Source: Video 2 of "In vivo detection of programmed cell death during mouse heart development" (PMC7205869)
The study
The authors make mouse embryonic stem cells (mESCs) and a mouse line that express secreted Annexin V fused to YFP, as a genetic reporter for programmed cell death (PCD), and test it in culture and in embryos, chiefly in the heart.

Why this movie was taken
It is the comparison with an established probe. Non-transgenic G4 mESCs, which grow in colonies, were pre-incubated for 30 min with 1 µM commercial Annexin V-FITC, then given 40 µM hydroxytamoxifen (4-OHT) to induce PCD. Green is Annexin V-FITC, which binds phosphatidylserine exposed on the outer side of the cell membrane; unbound probe can also give green background. Grey is transmitted light. Single panel, fluorescence microscope, 20× air objective, one image every 5 min; the printed clock runs from 0 to about 5 h 45 min. Scale bar 20 µm.

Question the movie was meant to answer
After 4-OHT, does Annexin V-FITC signal on the cells change, where and when, and how does cell shape change over time?

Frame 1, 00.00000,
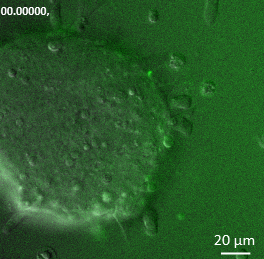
The system is a colony of mouse embryonic stem cells, packed so tightly, in such colonies largely by E-cadherin adhesion, that it forms a smooth-edged dome in which single cell outlines are hard to see. A few rounded or elongated cells lie outside it, and a thin process extends from its lower margin.

In healthy cells, ATP-driven flippases keep phosphatidylserine on the inner leaflet of the plasma membrane. In apoptosis, caspases inactivate flippases and activate scramblases such as Xkr8 (PMC12592367), so the lipid appears outside, where Annexin V binds it in the presence of calcium. A ruptured membrane also lets the probe reach inner-leaflet lipid, so signal alone does not prove apoptosis. These cells carry no transgene for 4-OHT to activate, so at 40 µM it probably kills by general toxicity. The route is open: in lung adenocarcinoma cells 4-OHT can cause a ferroptosis-like death (PMC13551091).

At this starting point the colony is intact and mostly unlabelled. Annexin V-FITC marks only a few spots along its margin, including a small rounded body on the right edge, probably the spontaneous death or debris common in stem cell cultures. The even glow over the cell-free area is most likely unbound probe, so binding must be judged as local signal on cells above that background.

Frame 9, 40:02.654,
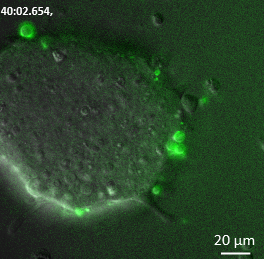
Cells at the colony margin are exposing phosphatidylserine, one after another, while most of the colony stays unlabelled. On the upper edge a cell is already round but almost unlabelled at 10 min; its Annexin V-FITC signal is faint at 15 min, about doubles to a clear ring by 25 min and is still bright at 40 min. Rounding thus comes before strong exposure in this cell. The small labelled body on the right edge brightens and is joined by others, making a cluster by 35 min, and a patch on the lower margin builds from about 20 min. The ring-like label fits binding at the plasma membrane, and it strengthens while the free-probe background falls by about half (bleaching or depletion), so it is real accumulation.

The step from faint to bright within 10 to 20 min suggests a switch-like loss of lipid asymmetry, probably scramblase activation, though leaky membranes are not excluded. Rounded labelled bodies protruding from the edge suggest dying cells being extruded. Margin cells may meet the drug first, but poor probe penetration could also hide deaths inside. Several elongated cells outside have left their positions or rounded up, without clear label.

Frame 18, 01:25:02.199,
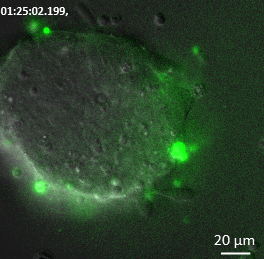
Death is still proceeding cell by cell at the margin, and another cell shows the order of steps. On the lower left edge it bulges out as a rounded body with only a faint Annexin V-FITC ring at about 1 h, then carries a clear label by 1 h 05 that strengthens to 1 h 25. Rounding and extrusion thus precede most detectable phosphatidylserine exposure here, probably through caspase-activated actomyosin contraction. A ring beside the first labelled cell on the upper edge becomes a smaller, brighter body, consistent with apoptotic shrinkage, and the right-hand cluster merges into one intense mass. The earlier lower patch blurs into haze, so it has probably left focus or broken up. Haze along the right margin also grows, perhaps from labelled cells out of focus.

The colony becomes rounder while a loose cell above it stays put, suggesting cortical tension or weakening attachment rather than stage drift. The unlabelled rounded cell at the right edge becomes angular and spreads, so rounding alone does not mean death. A loose, berry-shaped cell with almost no label then moves about 9 µm toward the colony between 1 h 05 and 1 h 15 and ends at the tip of this spread edge, so a living margin cell is probably pulling it in.

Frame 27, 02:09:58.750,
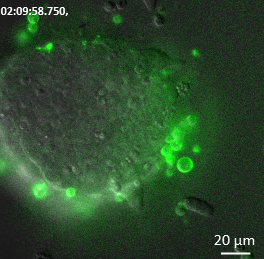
Dying cells at the margin are breaking up or blebbing into rounded, phosphatidylserine-exposing bodies, while the colony's in-focus interior stays largely unlabelled. From about 1 h 40 the intense mass on the right edge resolves into several Annexin V-FITC rings, so the earlier merging was probably crowding and blur rather than fusion. Apoptotic fragmentation fits, probably driven by ROCK1-activated actomyosin, but several cells coming apart or into focus could look alike.

A detached ring about 11 µm wide appears beside this cluster within 5 min. Its dim centre suggests its membrane still largely excludes the probe; the body could be a swollen bleb or a drifting dead cell, since its origin is not seen. Two smaller rings appear just as suddenly by 2 h 10 outside the upper edge, next to the first labelled cell, and also probably drifted in or came into focus. On the lower margin, a faint spot becomes a clear ring by 1 h 55, a further cell or fragment.

The colony's upper edge retracts by about 10 µm while loose cells beyond it hardly move, supporting weakened attachment or contraction. The elongated cell at lower right shortens and pulls away between about 2 h and 2 h 10, apparently carrying a faintly labelled body.

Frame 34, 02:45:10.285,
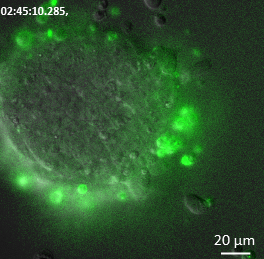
Phosphatidylserine-exposing bodies at the margin are now collapsing as well as separating. The detached ring beside the right-hand cluster, still intact at 2 h 25, becomes a much smaller, intensely labelled clump in nearly the same place by 2 h 30. Its bright area roughly halves while its total Annexin V-FITC signal stays within about 10%, so the same membrane most likely crumpled and concentrated its bound probe. Loss of membrane integrity is the probable cause, although replacement by another body is not excluded. The neighbouring cluster divides into two masses of rings and lobes, consistent with continuing fragmentation.

At the upper-right margin a large rounded cell or bulge emerges and gains only faint label by 2 h 45, again suggesting rounding before strong exposure. Along the upper edge several more labelled bodies appear, so death is spreading around the margin. The lower-left dying cell alternates between sharp ring and blur, so its fluctuations reflect focus, not reversible lipid exposure.

Labelled bodies along the left margin shift with the colony, and the in-focus interior moves the same way by about 4 µm past a loose cell that stays put, so the colony is at least partly sliding rather than only contracting. The detached elongated cell shortens to an oval and stays largely unlabelled, while its attached labelled body appears to move to the opposite side; this suggests a live cell reshaping or turning, without showing engulfment.

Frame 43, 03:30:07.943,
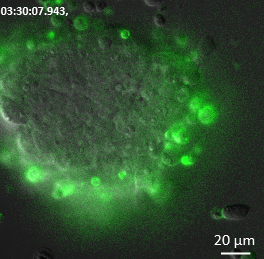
The colony margin is loosening as more cells round up, and rounding and phosphatidylserine exposure do not keep a fixed interval. Below the right-hand cluster, a cell or large bleb bulges out from about 2 h 50 but still carries only a faint Annexin V-FITC outline at 3 h 30. It may have slow scramblase activation, or be a live cell losing adhesion. On the upper edge, a body that already carries a thin ring by 2 h 55 fades out of focus and returns as a bright body at 3 h 10, and another labelled ring appears just outside the edge after 3 h 20.

The outer labelled mass resolves into two bodies that move outward, while the collapsed clump beside it stays fixed and bright, a stable end state. The in-focus colony interior slides about 7 µm in this interval, in the direction of these bodies, while the clump and a loose cell above stay put. Overall contraction is therefore too simple an account; a colony losing its grip on the substrate fits better, and loss of cell–cell adhesion may contribute.

The detached cell rounds, re-elongates and travels roughly 25–30 µm past its labelled body, which then trails behind it. Such motility with little label suggests it is alive, without showing engulfment.

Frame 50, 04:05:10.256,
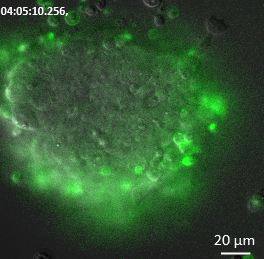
Dying bodies at the margin are passing quickly from swollen to collapsed, while two unlabelled cells show that others remain motile. Below the outer right-hand mass, a clear Annexin V-FITC ring appears at 3 h 55 and within 5 min is a small, intense clump in the same place. Its bright area falls to about a third while its total label falls by only about a fifth. This repeats the earlier ring-to-clump change and makes sudden crumpling of one membrane, probably on membrane failure, more likely than gradual shrinkage or replacement by another body. The older clump nearby stays bright. The faintly outlined bulge below the cluster still lacks strong label at 4 h, over an hour after emerging, so it may be a live cell losing adhesion.

At the upper right, an unlabelled cell moves about 20 µm out from the colony, trailing a thin process back toward it, probably active migration with a slowly released rear. The detached lower-right cell bends and travels on; by 3 h 50 label lies over a rounded body beside it. Attachment, overlap or uptake cannot be distinguished. The colony itself slides on by about 6 µm, and its in-focus interior remains largely unlabelled.

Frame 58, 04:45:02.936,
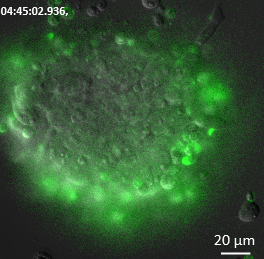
The dying cluster on the right margin is now fragmenting while neighbouring cells keep moving. Its phosphatidylserine-exposing membrane forms a large Annexin V-FITC ring at about 4 h 10 that lasts to 4 h 30, then by 4 h 35 gives way to a crowd of smaller rings, consistent with blebbing into apoptotic bodies, though overlapping cells could contribute. The two intense clumps beside it persist, supporting collapse as a lasting end state. Below them, a rounded cell or bleb bulges out by 4 h 20 and remains only weakly labelled 25 min later, again separating rounding from strong exposure.

The unlabelled upper-right cell elongates into a spindle with its rear near the colony, supporting active, probably actin-driven migration. The lower-right cell rounds by 4 h 25 while the labelled material lies outside it, so attachment or overlap now explains the earlier label better than uptake. Its rounding without surface label could reflect loss of adhesion or mitotic entry; no division is visible. The in-focus colony interior remains largely unlabelled.

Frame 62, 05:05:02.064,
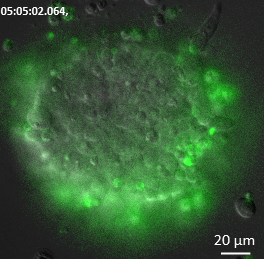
The colony is losing its grip on the substrate and shifting largely as a unit. Its left margin moves inward by about 10 µm in 20 min while blurred Annexin V-FITC patches under the lower margin and features within the colony move the same way by about 9 µm, and the outer right-hand mass moves outward. This is several times faster than its slide over the preceding 40 min. Loose cells above and the two collapsed clumps hardly move, so stage drift is excluded. Sliding or rolling as adhesion weakens is the likely cause.

The rounded bulge below the cluster gives way to smaller, weakly labelled lobes by about 4 h 55. Blebbing before strong phosphatidylserine exposure fits, though refocusing or retraction could too. The neighbouring fragmented cluster spreads out.

The upper-right spindle cell bends without clear surface label; a labelled body beside its rear shows contact, not uptake. The lower-right cell stays rounded without dividing, leaving mitosis or adhesion loss open. The in-focus interior remains largely unlabelled.

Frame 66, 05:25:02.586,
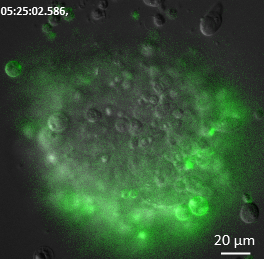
The colony is still moving as a loosely held mass, which brings cells that already expose phosphatidylserine into view. Two blurred labelled patches at its lower right margin sharpen by 5 h 20 into Annexin V-FITC rings, the larger about 13 µm wide and probably a rounded dying cell with blebs. They were labelled beforehand, so this is mainly refocusing, not new lipid exposure. The upper margin retreats as patches below move outward, while the two collapsed clumps stay nearly fixed, supporting sliding or rolling. More rounded cells or blebs stand out inside the colony without bright rings, perhaps as cohesion fails.

A labelled body about 11 µm wide appears outside the left margin by 5 h 15; its origin is unseen. The weak lobes below the cluster look like rounded outlines at 5 h 15–5 h 20, then blur, so I now trust my blebbing reading less.

The upper-right spindle cell leaves the colony-side labelled body and rounds abruptly by 5 h 25, without surface label. The lower-right cell has stayed round for an hour undivided, making normal mitosis less likely.

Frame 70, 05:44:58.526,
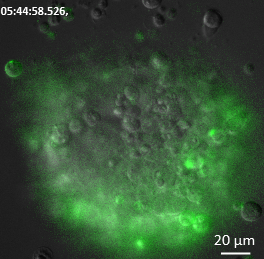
A large dying cell at the lower right margin abruptly loses its smooth outline, probably through blebbing or membrane failure. Its Annexin V-FITC ring stays intact to 5 h 35, with bright spots on it, then gives way within 5 min to smaller lobes. The ring beside it stays recognisable, so defocus alone is unlikely, though overlap may contribute.

The colony keeps sliding or rolling: its lower labelled patches move outward by about 4–9 µm while the two collapsed clumps stay nearly fixed. More rounded cells or blebs stand out in its upper interior without bright rings, fitting failing cohesion, though probe access may limit labelling there.

The upper-right cell's body moves into the process it had extended away from the colony, leaving a tail behind by 5 h 40. Its earlier "rounding" was therefore probably a step in migration. The lower-right cell remains round, undivided and unlabelled, while its labelled neighbour shifts around its edge, favouring attachment over uptake. Several other loose cells above the colony are also still unlabelled. Death thus remains asynchronous at the end of the movie.

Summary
Healthy stem cells keep phosphatidylserine on the inner membrane leaflet, while dying cells expose it by scrambling lipids or rupturing, and Annexin V-FITC then binds. At time 0 this colony is a smooth, tightly packed dome with a few labelled marginal spots. By 25–35 min individual margin cells carry rings or clusters of label, and by 2 h 10 many labelled rounded bodies line the edge. Exposure is asynchronous. Some cells round or bulge out before labelling strongly, and later bodies apparently fragment (about 4 h 35) or turn from rings into small, intense clumps (2 h 25–2 h 30 and 3 h 55–4 h).

The colony also loses its smooth edge and its grip. It slides by roughly 17 µm between 2 h 10 and 4 h 05 past loose cells that stay put, then faster after about 4 h 45 (about 9 µm in 20 min), probably through failing adhesion. By 5 h 45 rounded cells or blebs stand out in its interior, mostly without bright rings. Several loose cells stay largely unlabelled; two of them migrate, and the lower-right one has been round since about 4 h 25.

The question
Partly answered. Annexin V-FITC signal on cells increases, first at the colony margin: sparse at 0, clear rings by 25–35 min, many labelled bodies by 2 h 10, and more around the edge at 3 h 30 and 5 h 05. Free-probe background falls meanwhile, supporting real binding, although late haze mixes in out-of-focus cells. Cells round, bulge, probably bleb and fragment, and some bodies collapse; the smooth dome becomes a loose mass by 5 h 45. Rounding often precedes strong label, by 5–15 min in the first clear cases but by over an hour in a bulge that may not be dying at all. Without an untreated control or membrane-integrity dye, the movie cannot prove that 4-OHT caused this or separate apoptosis from rupture. Interior timing remains uncertain.

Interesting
1. Labelled rings become intense, lasting clumps within 5 min (2 h 25–2 h 30 and 3 h 55–4 h). The bright area falls by half to two thirds while total label drops by only about 10–20%, so one membrane probably crumples, perhaps when it fails after phosphatidylserine exposure, as in secondary necrosis. Confidence is fairly high for collapse of the same body, low for membrane failure. Test: propidium iodide with 30-s confocal imaging.

2. Label stays concentrated at the margin, while the late interior loosens and shows rounded cells without bright rings. Margin cells may die first, or probe may not reach deeper cells. In the paper's Video 1, where treated cells secrete their own Annexin V-YFP, most bright bodies also lie near the colony edge, which makes probe access a less likely sole cause. Confidence is high for the pattern, low for the cause. Test: an intracellular caspase reporter with optical sections, or dissociating colonies before staining.

3. Two loose cells migrate while largely unlabelled, and the lower-right one keeps a labelled body beside it for hours before staying round and undivided. They may resist 4-OHT or be slow to respond; the contact could be adhesion to a dying neighbour. Confidence is high for the motility, low for resistance. Test: caspase and mitotic reporters, longer tracking, and a pH-sensitive label for engulfment.

